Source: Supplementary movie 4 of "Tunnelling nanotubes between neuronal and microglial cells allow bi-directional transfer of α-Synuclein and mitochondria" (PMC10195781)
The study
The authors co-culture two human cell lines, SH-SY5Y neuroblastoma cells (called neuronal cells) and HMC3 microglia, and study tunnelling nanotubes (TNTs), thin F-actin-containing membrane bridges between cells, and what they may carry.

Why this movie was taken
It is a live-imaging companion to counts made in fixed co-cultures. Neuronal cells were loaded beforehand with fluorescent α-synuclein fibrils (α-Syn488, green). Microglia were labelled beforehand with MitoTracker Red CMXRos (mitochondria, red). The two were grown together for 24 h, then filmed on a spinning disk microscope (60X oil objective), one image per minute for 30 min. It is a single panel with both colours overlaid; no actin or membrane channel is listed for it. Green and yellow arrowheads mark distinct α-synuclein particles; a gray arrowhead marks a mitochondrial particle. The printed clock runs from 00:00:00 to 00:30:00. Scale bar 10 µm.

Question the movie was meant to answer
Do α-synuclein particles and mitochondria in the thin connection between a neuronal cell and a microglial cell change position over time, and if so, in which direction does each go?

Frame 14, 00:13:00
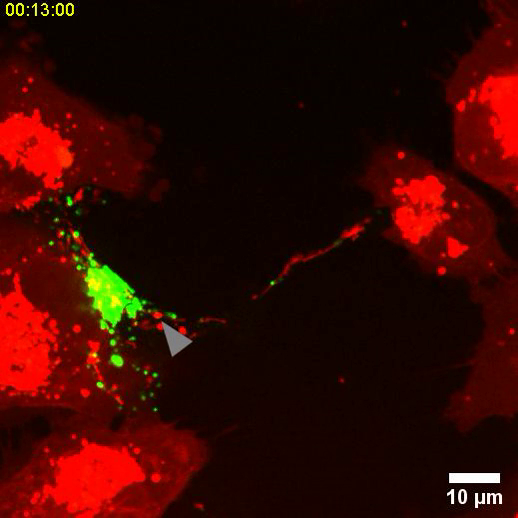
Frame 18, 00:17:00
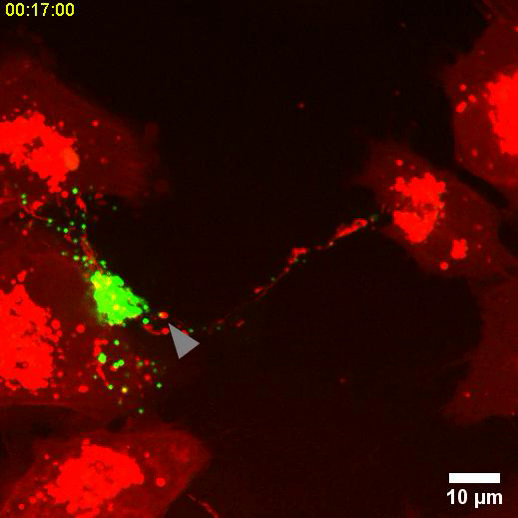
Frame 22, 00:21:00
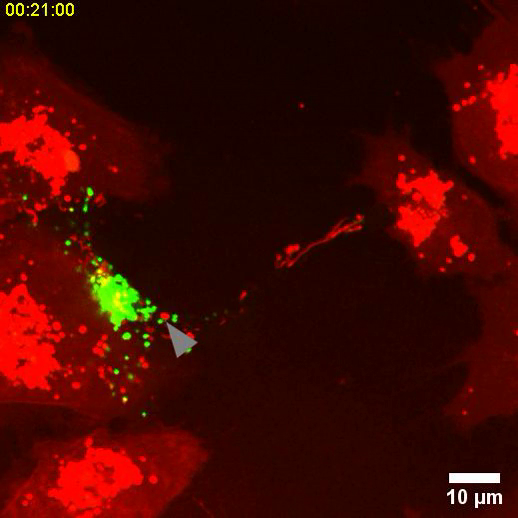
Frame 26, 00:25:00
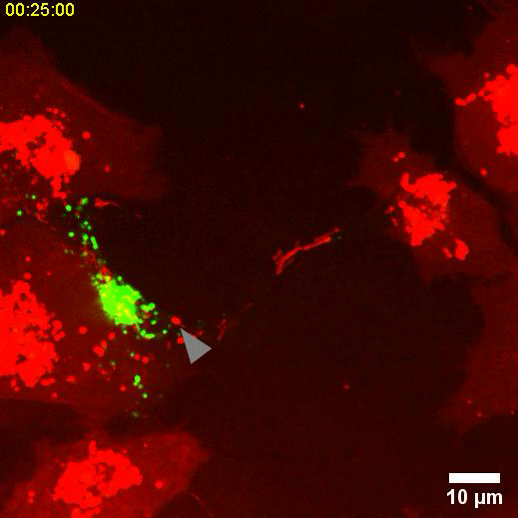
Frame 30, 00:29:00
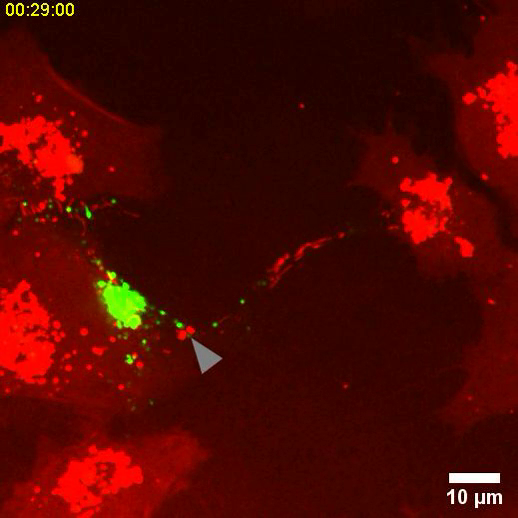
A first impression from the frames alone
Long bridge mitochondria vacate the microglial end as a group while faint α-synuclein remains in the emptied stretch. Frames show long MitoTracker strands reaching almost to the microglial cell early on. From about 20 min they bunch side by side in the middle of the bridge, and by 25 min their microglial-side ends have pulled several micrometres away. Faint α-Syn488 puncta still appear in the cleared segment, so the bridge probably persists there. Mitochondria can be moved individually, so a joint shift with a trailing gap suggests committed export, with no new mitochondria entering from the microglia in this window. Supply into the bridge may be limited or gated. Inference: a finite batch was loaded earlier. Loss of focus at that end is possible but is made less likely by the puncta seen there.

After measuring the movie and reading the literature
Mitochondria clear one end of a bridge
In one filmed bridge between a microglial cell and a neuron-like cell, the mitochondria bunch up and leave the microglial end empty for a few minutes, but a mitochondrion-like dot then appears in the gap, so there is no good sign that supply was shut off.

The tests that would settle the cause, a membrane channel, z-stacks and faster sampling, cannot be run on this file. What follows describes one event in one bridge.

The event is real. Early on, MitoTracker-stained mitochondria run almost to the distant microglia. Between 22 and 26 min their microglial-side tip draws back about 8.8 µm, near 36 nm/s, leaving a stretch with no red ridge in frames 25-27. The field does not drift and displayed brightness rises, so neither drift nor bleaching explains it. A faint α-synuclein punctum sits just beyond the tip, though most of the cleared stretch has none.

The reading as committed export with supply shut is not supported. The group mostly shortens: at half-maximum the neuron-facing front moves 4 pixels while the rear moves about 40. Against this, a lower threshold has the front advancing 17 pixels, the centre shifts 4-5 µm toward the neuron, and the red total falls by about a third over these frames. Some neuron-ward movement is therefore real, but most strands remain mid-bridge when filming ends.

Nor is supply clearly shut. At 28 min a red granule sits alone in the gap, at 29 min one lies just behind the strand, and at 30 min one merges with its tip, with contrast 8 and 20 times the control maximum in the first two. That it is one mitochondrion from the microglia is inferred from a single sequence; it could have come into focus.

The focus argument is mixed. The punctum is sharp as the gap opens but blurred from frame 27. Blurred fits also occur there in frames 18-21, when mitochondria were plainly visible, so blur does not track the loss.

The simplest account is stop-start transport with bunching, perhaps helped by slackening. Published nanotube speeds of 17.5 to 28 nm/s on average, up to 256 nm/s, fit but identify no motor. Light stress or retraction remains a rival: the bridge bows, microglial mitochondria look rounder by eye, and movie 3 cells bleb. In movie 3, the only other movie with this channel, the tube also empties, but as separate beads, so grouped clearing repeats in 0 of 1.

The paper uses this movie for opposite movement of α-synuclein and one mitochondrial particle; I found no mention of bunching or an empty end. Its stills, Fig. S5, were not available. Relative to PMC5833423, what is left as new is one example of a transiently emptied donor end.

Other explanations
1. Committed export of a finite batch with supply shut (first reader), about 0.10. For: the centre moves 4-5 µm toward the neuron; at a low threshold the front also advances 17 px; thin red pieces extend toward the neuron in frames 25-28; no red ridge in the gap in frames 25-27. Against: at half-maximum the front hardly moves, most strands still lie mid-bridge at 30 min, and 1 red granule appears in the gap. Three minutes without entry cannot show gating.

2. Loss of focus at the microglial end, about 0.12 as main cause. For: gap punctum FWHM 0.6 µm in frames 24-26 but 1.0-1.4 µm in 27-31, while other bridge puncta are 0.6-1.0. Against: the gap opens in frames 24-26 when puncta there are sharp; blur of that size should not erase a peak of about +80. Wide fits (1.2-1.4 µm, poor R2 0.5-0.8) also occur there in frames 18, 20 and 21, when mitochondria were plainly visible, so blur there neither dates nor explains the loss. No z-stack exists to settle it.

3. Slackening or retraction of the process, possibly light stress, about 0.19. For: the bridge bows, the microglial edge withdraws, microglial mitochondria look rounder with time by eye (not measured), movie 3 cells bleb, and red MitoTracker phototoxicity is documented in Drp1-depleted fibroblasts. Against: edge withdrawal in the fast phase is only 1.4 µm. Untestable without a membrane channel.

4. Bleaching or display scaling alone, about 0.01. Displayed red brightness rises through the film.

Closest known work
Nearest opened: PMC5833423 (passages). Mitochondria in nanotubes between heart cells move in saltatory fashion, mean 17.5 nm/s, maximum 256 nm/s. Same: slow stop-start movement. Left as new: one bridge in which strands bunch mid-tube and the donor end is empty for minutes.

PMC11011538 (opened, passages): B-lymphoma nanotubes, uni- and bidirectional saltatory movement, 28 nm/s; mitochondria mostly left the tubes at high nocodazole. Differs: emptying was drug-induced.

PMC10195781 (source, opened): this movie, single particle followed.

PMC13376753 (opened, passages): same cell lines, damaged mitochondria passing from neuronal cells to microglia.

PMC12002979 (opened, passages): protocol for α-synuclein and mitochondrial transfer between primary neurons and microglia with the same dye.

PMC11853634 (opened, passages): phototoxic shape change with red mitochondrial dyes; bears on a rival.

PMC8527836 (search result only): α-synuclein sharing between microglia.

Titles and openings from seven searches showed no grouped clearing of the donor end; this is a limited search.

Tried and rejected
First kymograph band missed the bridge and was discarded; repeated on the correct path. Whole-frame registration gave an apparent 10 px shift; a static speck shows none. Automatic nearest-gap distance fails from frame 25 because root granules count as bridge, so tip percentiles were used. A fixed threshold is affected by rising display brightness, so relative thresholds were run; these disagree on the front (277 to 273 or 277 to 260), so 'pure compaction' is dropped for 'mostly shortening'. Puncta as proof of focus: holds for frames 24-26, fails later. No new entry: contradicted by 1 granule. Green specks within red strands were not counted, since compression produces them.

